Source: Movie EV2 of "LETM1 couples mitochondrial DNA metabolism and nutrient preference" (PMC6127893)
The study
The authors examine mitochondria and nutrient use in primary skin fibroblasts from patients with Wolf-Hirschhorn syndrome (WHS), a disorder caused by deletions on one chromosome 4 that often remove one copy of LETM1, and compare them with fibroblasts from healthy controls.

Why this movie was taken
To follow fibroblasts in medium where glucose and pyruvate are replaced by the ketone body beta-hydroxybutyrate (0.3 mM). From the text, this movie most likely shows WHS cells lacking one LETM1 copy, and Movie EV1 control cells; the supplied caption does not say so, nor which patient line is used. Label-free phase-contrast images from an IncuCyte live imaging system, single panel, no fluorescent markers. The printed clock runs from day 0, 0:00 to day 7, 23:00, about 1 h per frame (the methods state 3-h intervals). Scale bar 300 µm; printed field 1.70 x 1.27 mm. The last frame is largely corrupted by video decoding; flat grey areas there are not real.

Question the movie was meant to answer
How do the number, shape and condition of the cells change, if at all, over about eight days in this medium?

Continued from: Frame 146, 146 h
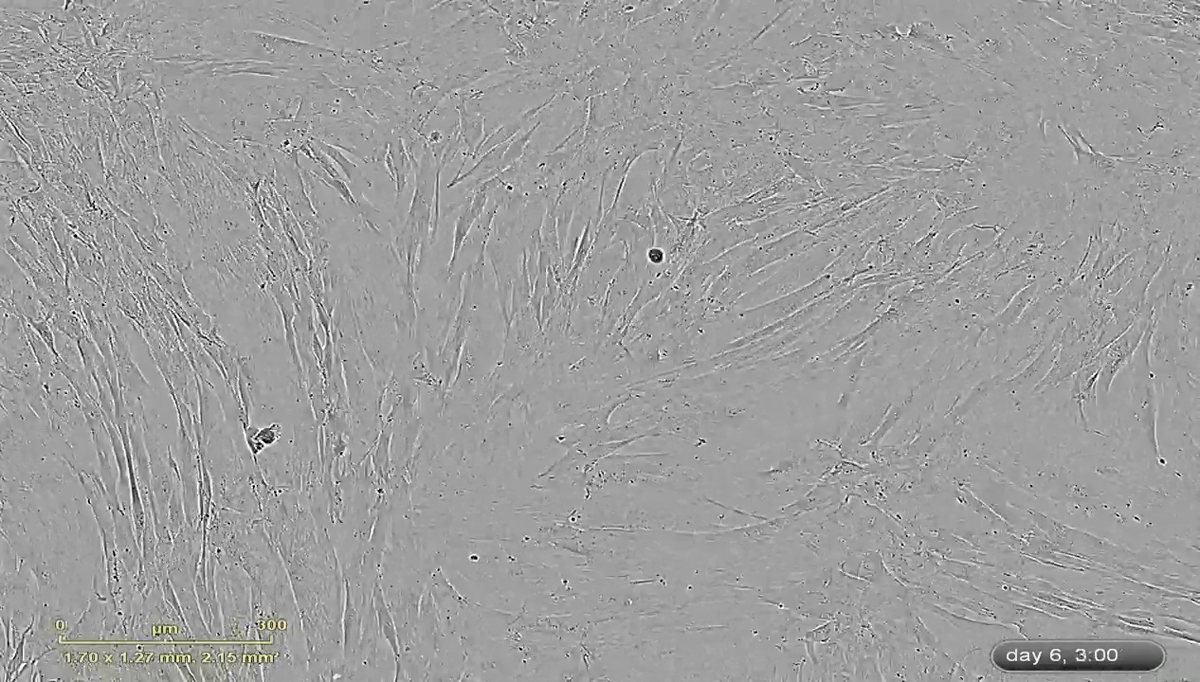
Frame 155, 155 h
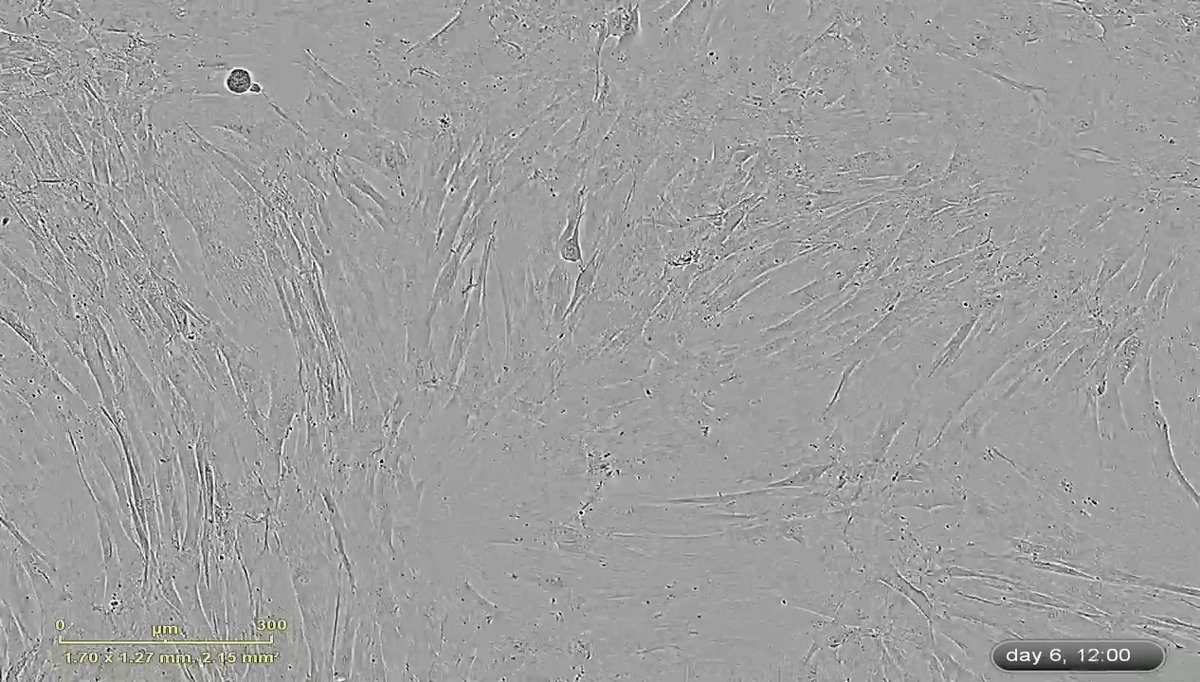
The fibroblasts are dividing and losing cells side by side, with the sheet still intact. The lobed cell at the stream's inner edge flattens by 147 h, which favours completed mitosis over blebbing, though two daughters are not resolved. Between stream and fan a cell rounds at 153 h, is two lobed bodies at 154 h and is spread, ruffled cells by 155 h, a probable division. Compact cells at 151 h, in the stream and at the field's far margin, and another in the fan at 153 h are gone or flattened an hour later, as mitotic rounding would predict.

Losses are clearer than before. The round fan cell of 146 h is replaced at 147 h by a small granular cluster that persists to 155 h, so it probably died. A lobed, granular body in the sparse centre at 149 h becomes pale patches and particles by 151 h; that could be apoptotic fragmentation or a cell flattening after division.

Above the stream, a spindle retracts at 150 h, stays rounded from 151 to 155 h, shifts about 80 µm and ends with a bleb-like body. It is probably loosely attached and dying, or delayed in mitosis. The streams and fan do not thin, so death remains scattered.

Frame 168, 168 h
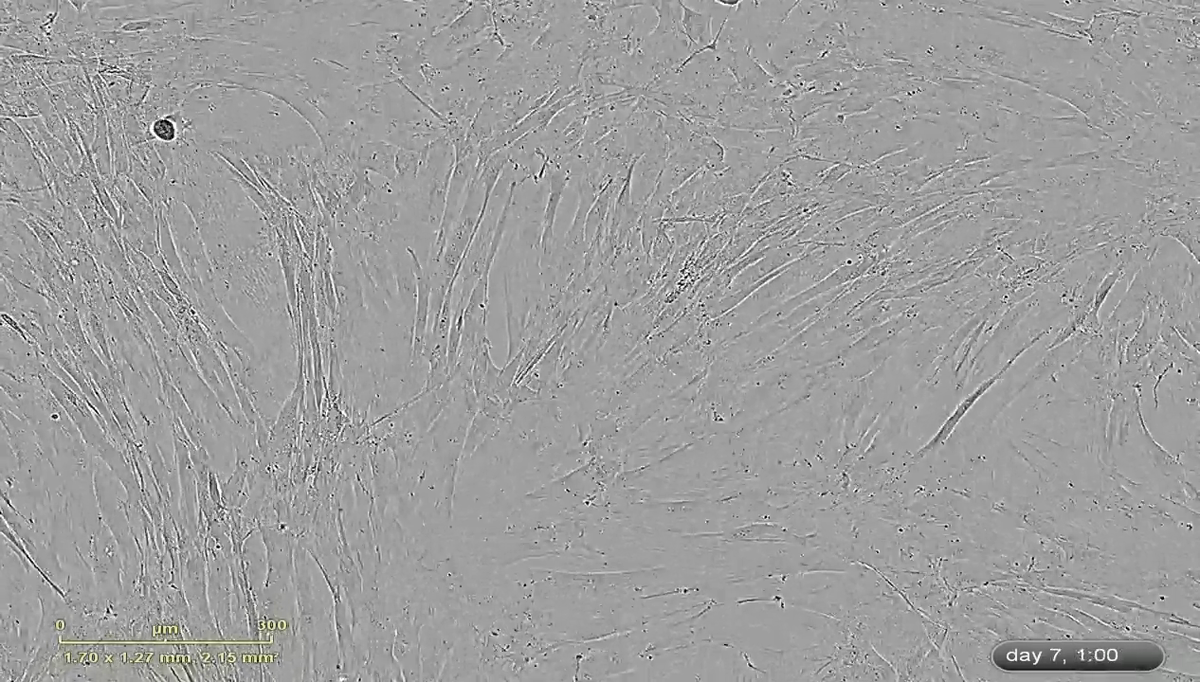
The fibroblasts keep their sheet through day 6 while a few cells round up, divide or die. The large cell above the stream stays round from 155 to 168 h, so it has not respread in at least 17 h. It drifts about 125 µm, and by 168 h looks smaller and darker, with a ragged edge and particles beside it. That makes normal mitosis very unlikely; it is probably dying, perhaps after mitotic arrest, and carried by its neighbours.

Shorter roundings continue: compact cells in the upper fan at 157 h and 164 h are each gone about 2 h later, as mitosis would predict. A spindle at the field's far margin thickens by 159 h, is round with a tail at 161 h and gone by 164 h; it may have divided, detached or left view. In the sparse centre, a cell is smoothly round at 160 h, becomes a flattening patch with a string of dark, bleb-like bodies at 161 h, and leaves only flat cell material from 162 h. Such brief rounding suits division with blebbing at least as well as death.

Few compact cells remain at 166-168 h, but such dips have been temporary before. The streams and fan do not thin, so energy supply still suffices for most cells.

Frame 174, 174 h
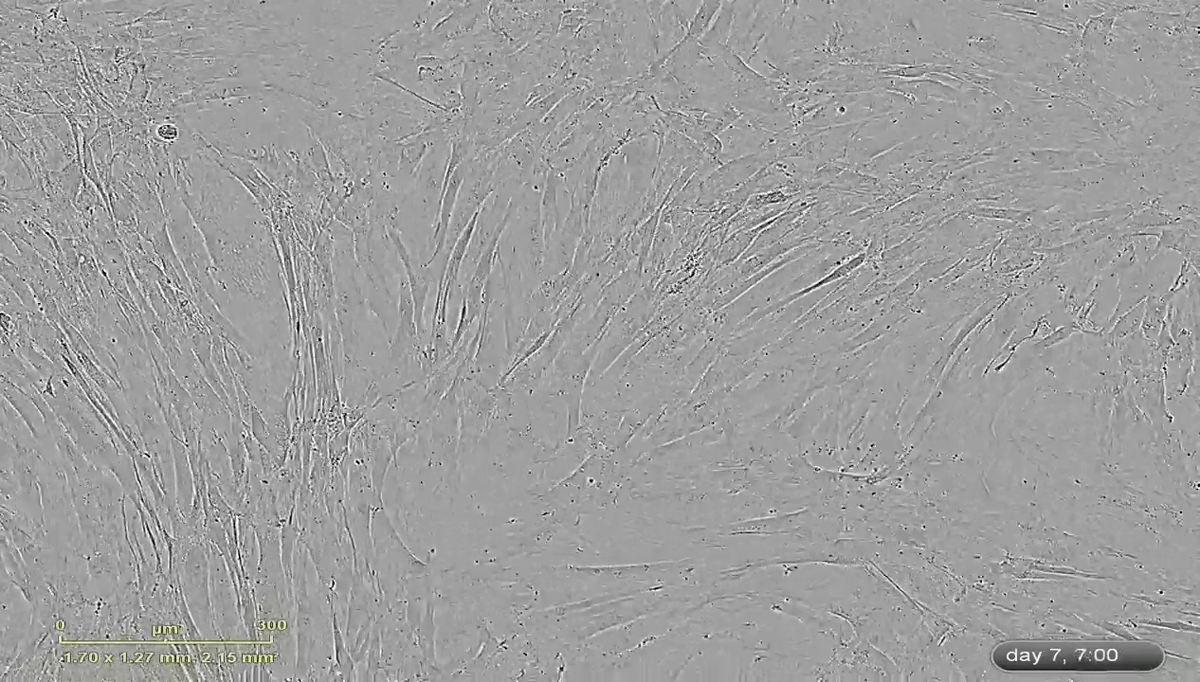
The long-rounded cell above the stream has probably finished dying. It stays dark and compact through 170 h, tightening slightly, then by 171 h abruptly turns pale and granular and remains so to 174 h, never respreading. Phase contrast depends on how much dense material a cell holds, so this step within an hour suggests that its membrane ruptured and cytoplasm leaked out, leaving a coarse remnant. That would be necrosis, perhaps secondary to apoptosis; no membrane dye confirms it. The death reading from 168 h is strengthened.

The living fibroblasts keep reshaping. The thick spindle at the fan's lower edge shortens and is no longer distinct by 171 h, probably having flattened or moved, while others sharpen within the fan. A small branched cell there at 174 h may be retracting.

I see no convincing mitotic rounding, so division may be slowing as the sheet crowds, but six hours is too short to tell. The streams and fan do not thin, so this death remains local.

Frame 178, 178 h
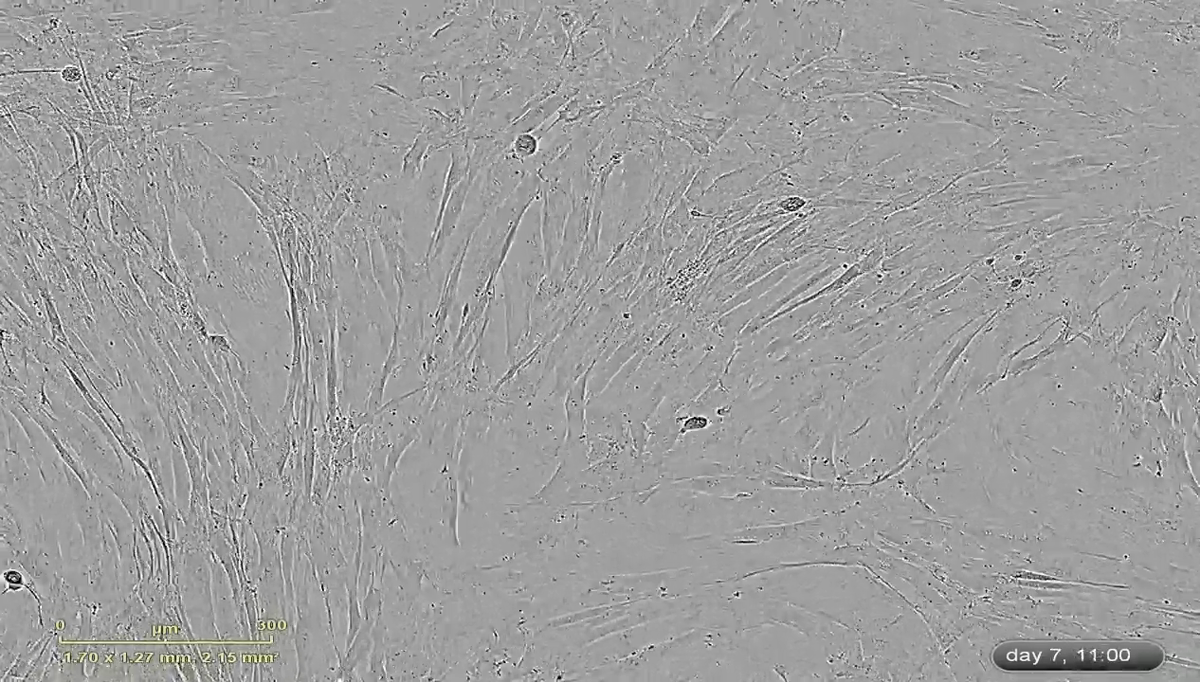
The fibroblasts are rounding up again, so the pause at 174 h was another dip rather than evidence that division was stopping. New compact cells appear almost hourly. A round cell with a faint bar across it sits in the upper fan at 176 h, and another lies lower in the fan at 177 h. Each is gone an hour later, as mitosis would predict, although loosely attached cells could also have drifted off. In the vertical stream, a round cell at 176 h is smaller and darker at 177 h and gone by 178 h. That shrinkage suits death and detachment better than division.

By 178 h, dark fragments in the outer fan and a dense body with a satellite piece in the sparse centre suggest further deaths. A granular fan cell also slowly compacts, while a newly rounded cell above could be mitotic. The pale remnant, if it is the same body, shifts about 150 µm between 175 and 176 h, as expected of a corpse without adhesions. The surrounding sheet holds, so losses remain scattered.

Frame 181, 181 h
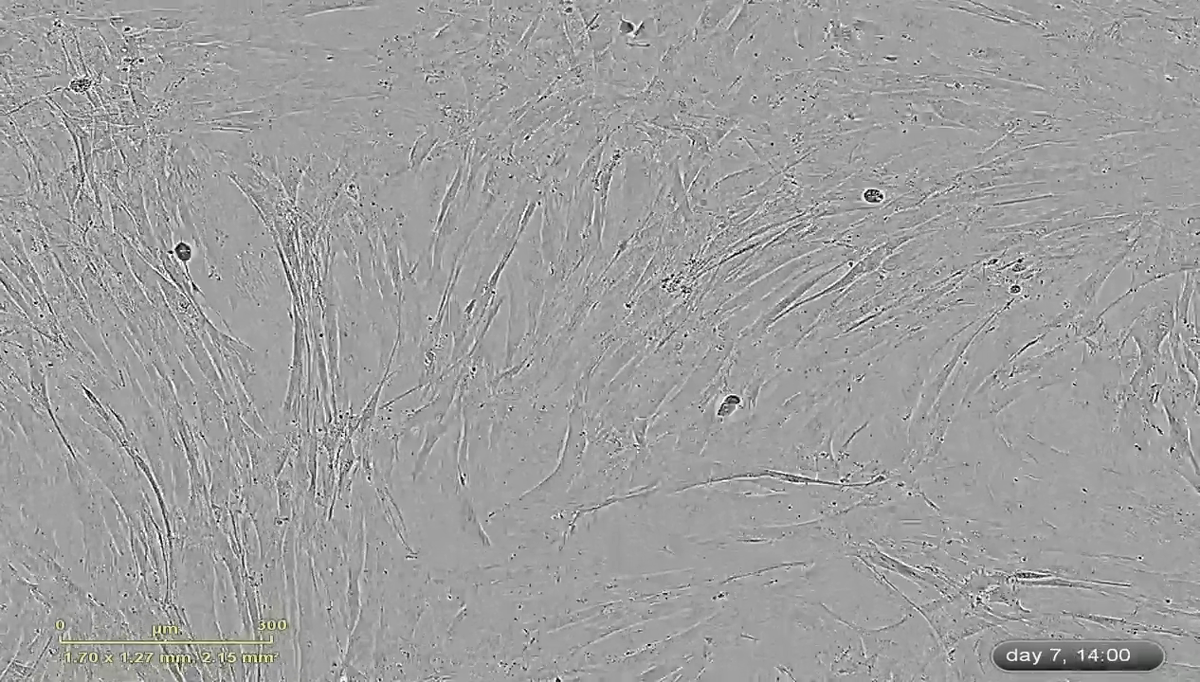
The fibroblasts are still dividing in the crowded sheet on the eighth day, alongside a few failing cells. The cell that was round above the granular fan cell at 178 h is gone at 179 h, as mitosis would predict. At the outer stream's lower edge, another round cell is replaced within that hour by thick spindles, possibly respreading daughters. Two compact cells above the fan at 180 h give better evidence: by 181 h one has become two small angular bodies and the other a pair of flattening patches, suggesting cytokinesis and early respreading. A newly rounded cell beside the stream has fine processes and a faint bar, probably chromosomes at metaphase.

The granular fan cell instead stays compact for three hours and drifts about 115 µm, and the dense body in the sparse centre drifts about 55 µm. Both are probably loosely attached and dying, though delayed mitosis is possible. The outer-fan fragments persist. The streams hold, so losses remain local.

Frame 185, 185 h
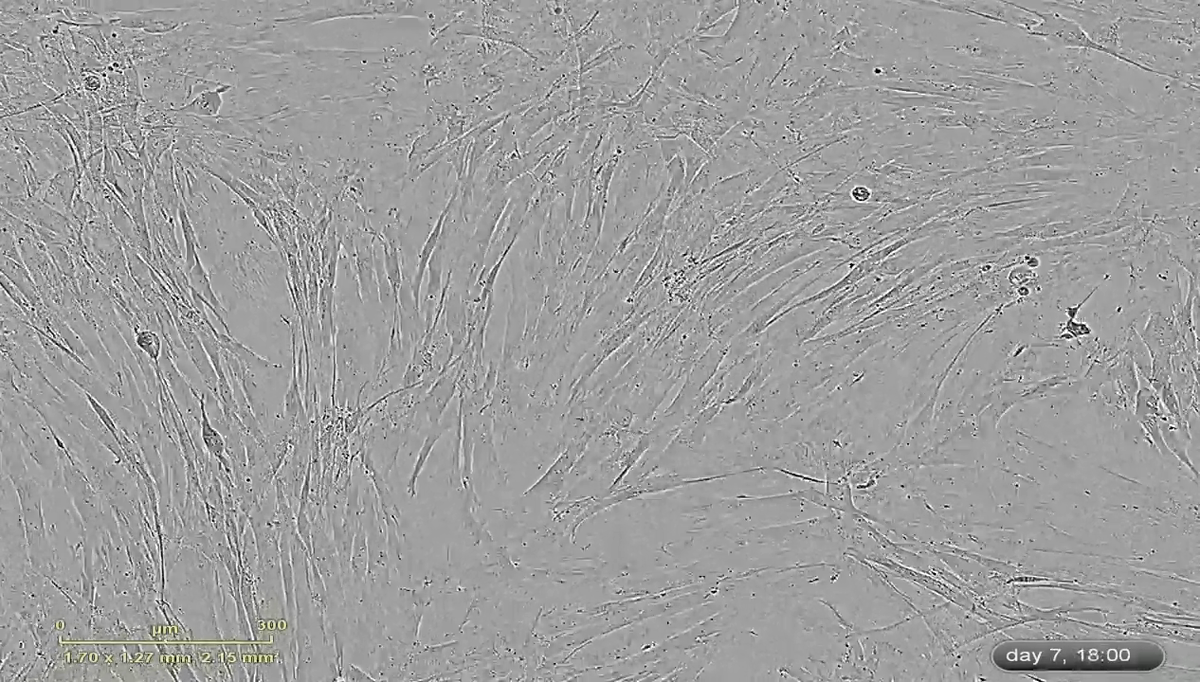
The fibroblasts complete another probable division in the sheet while nearby failing cells deteriorate. The cell with a bar beside the stream has become a smaller, elongated dark body with pieces at its ends at 182 h, and by 183 h a thick spindle lies at its site, thinning through 185 h. Respreading supports the metaphase reading, although I cannot resolve two daughters. Another compact cell in the vertical stream is present only at 182 h, as brief mitotic rounding would predict.

The dense body in the sparse centre instead pales at 182 h, shrinks at 183 h and is gone by 184 h, so death and detachment are now more likely than delayed mitosis. The granular fan cell remains compact without respreading, which also favours failure.

Near the field's far margin, a cell rounds by 184 h and is irregular and lobed by 185 h; this could be cytokinesis or blebbing. Two outer-stream cells are newly thickened, one nearly round with a tail, probably retracting before mitosis or under stress. The streams do not thin.

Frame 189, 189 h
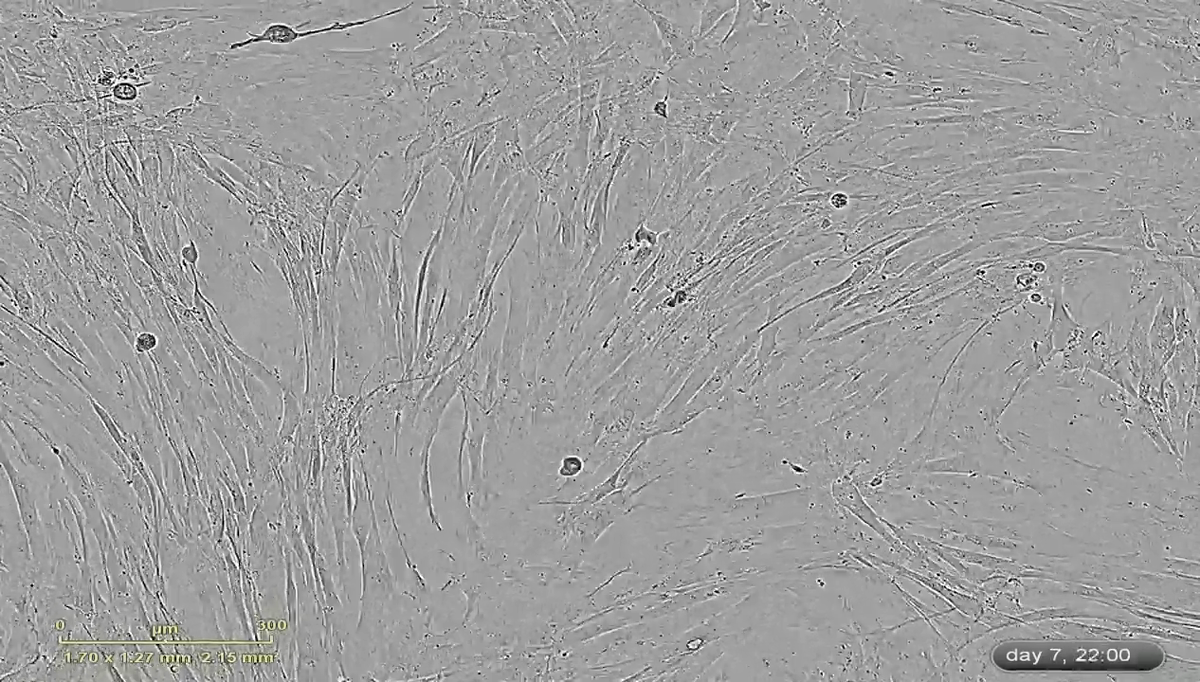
The fibroblasts are still rounding up and probably dividing late on day 8. In the fan, one cell that thickens at 186 h is two small, touching bodies at 187 h, and only spread cells remain at its site by 189 h. This suits cytokinesis and rapid respreading. Another pair, joined end to end lower in the fan at 186 h, is flattened or gone by 187 h. A third pair appears beside the granular debris at 189 h, two hours after a tailed cell rounded nearby, though I cannot link them.

Of the two outer-stream cells thickened at 185 h, one becomes a thin dark spindle beside a pale, flat body at 186 h, both flattened by 187 h, as two daughters would be. The other, with the tail, completes rounding at 186 h and stays round to 189 h, so it is delayed in mitosis or failing. The lobed cell at the far margin loses its compact form by 186 h, and flat cells later occupy the area. That leans toward division, but detachment remains possible. The granular fan cell never respreads, strengthening its death reading.

At 189 h about eight compact cells are scattered through a sheet that still holds its streams. Some may be stressed, but general collapse is not evident.

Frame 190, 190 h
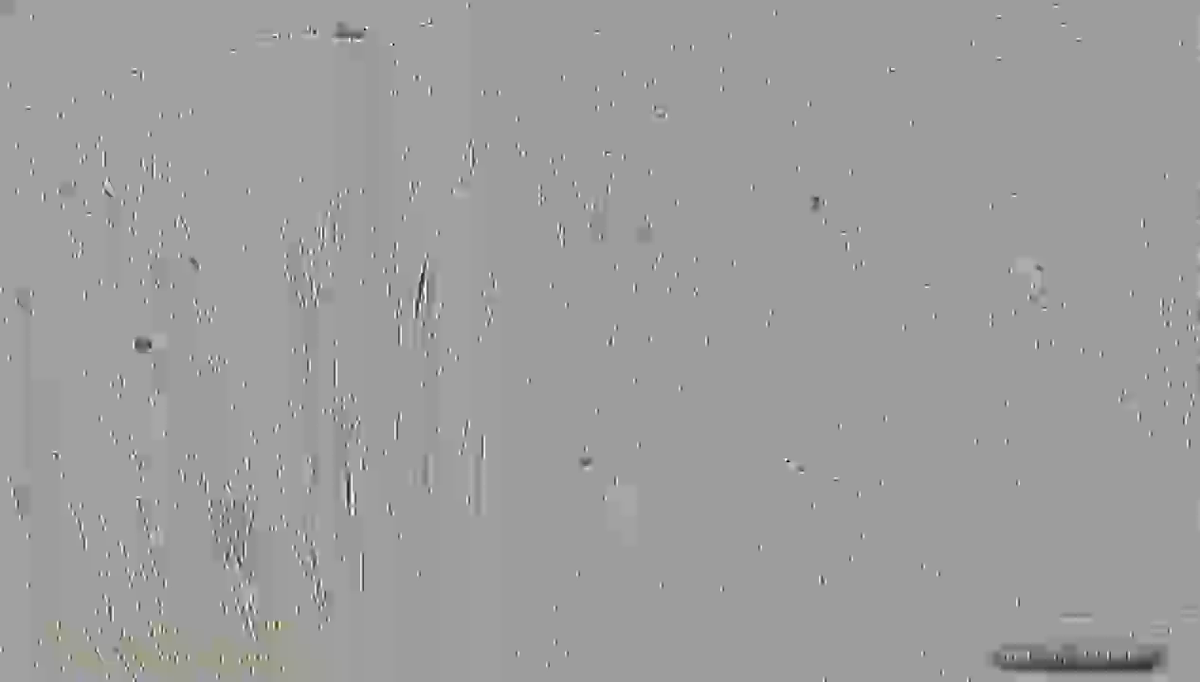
The fibroblasts cannot be followed into this last hour because decoding failure has erased most of the image, so the grey areas are not cell loss. Faint dark marks lie at or near three cells that were compact at 189 h, including the long-rounded outer-stream cell, but they cannot tell persistence from movement, and the fates of that cell and of the pair beside the granular debris stay open.

The last readable state, at day 7, 22:00, is therefore the endpoint. The fibroblasts spread within hours, formed a near-continuous sheet by about 102 h, and then kept it while some cells divided and others died. In the companion movie on the same medium, cells also form a sheet by about 102 h, but most then round up and the sheet is gone by about 146 h. If that movie shows controls and this one WHS cells, losing one LETM1 copy goes with survival here rather than with weakness. In other work, lowering LETM1 left more pyruvate dehydrogenase inactive and reduced pyruvate oxidation [PMC8012663], so such cells may already depend less on glucose. Whether beta-hydroxybutyrate supplied the ATP needs a no-ketone control or tracer measurements, since amino acids could contribute.

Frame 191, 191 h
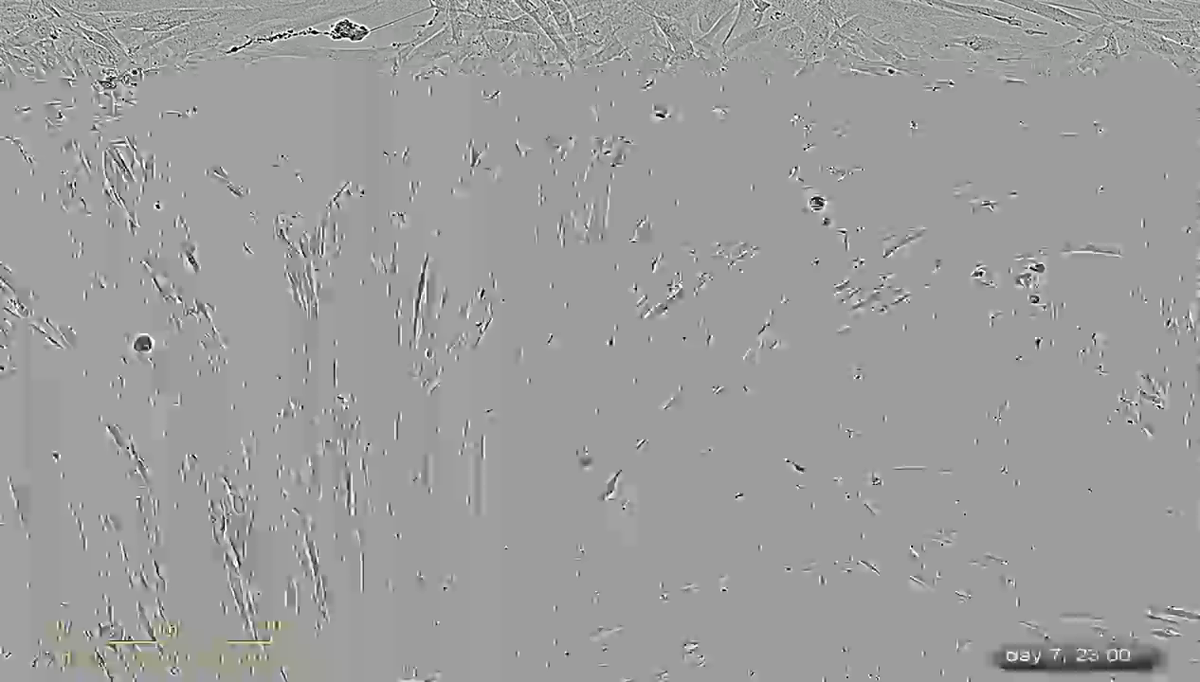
The fibroblasts still hold their sheet along the one readable edge at day 7, 23:00, so that strip, rather than the previous hour, is the endpoint. Cells there are flat, overlapping and tapered, with no gaps opening, which implies adhesion and ATP supply persist locally; the grey area says nothing about loss elsewhere.

Within that strip, one cell is a dark, granular, lobed clump trailing a beaded strand. A compact cell with long, thin processes lay about 95 µm away at 189 h; if it is the same one, it became lobed within two hours. It could therefore be dividing, with retraction fibres left behind, or starting to die.

Two round bodies also emerge from the grey. The one in the outer stream is probably the cell rounded since 186 h; if so, at least five hours without respreading favours failure or mitotic delay over normal division. The other, with a small satellite, could be dying or dividing. Small dark bodies elsewhere cannot settle the fate of the pair beside the granular debris. Living sheet and scattered compact cells therefore coexist to the end; what fuels them remains untested.

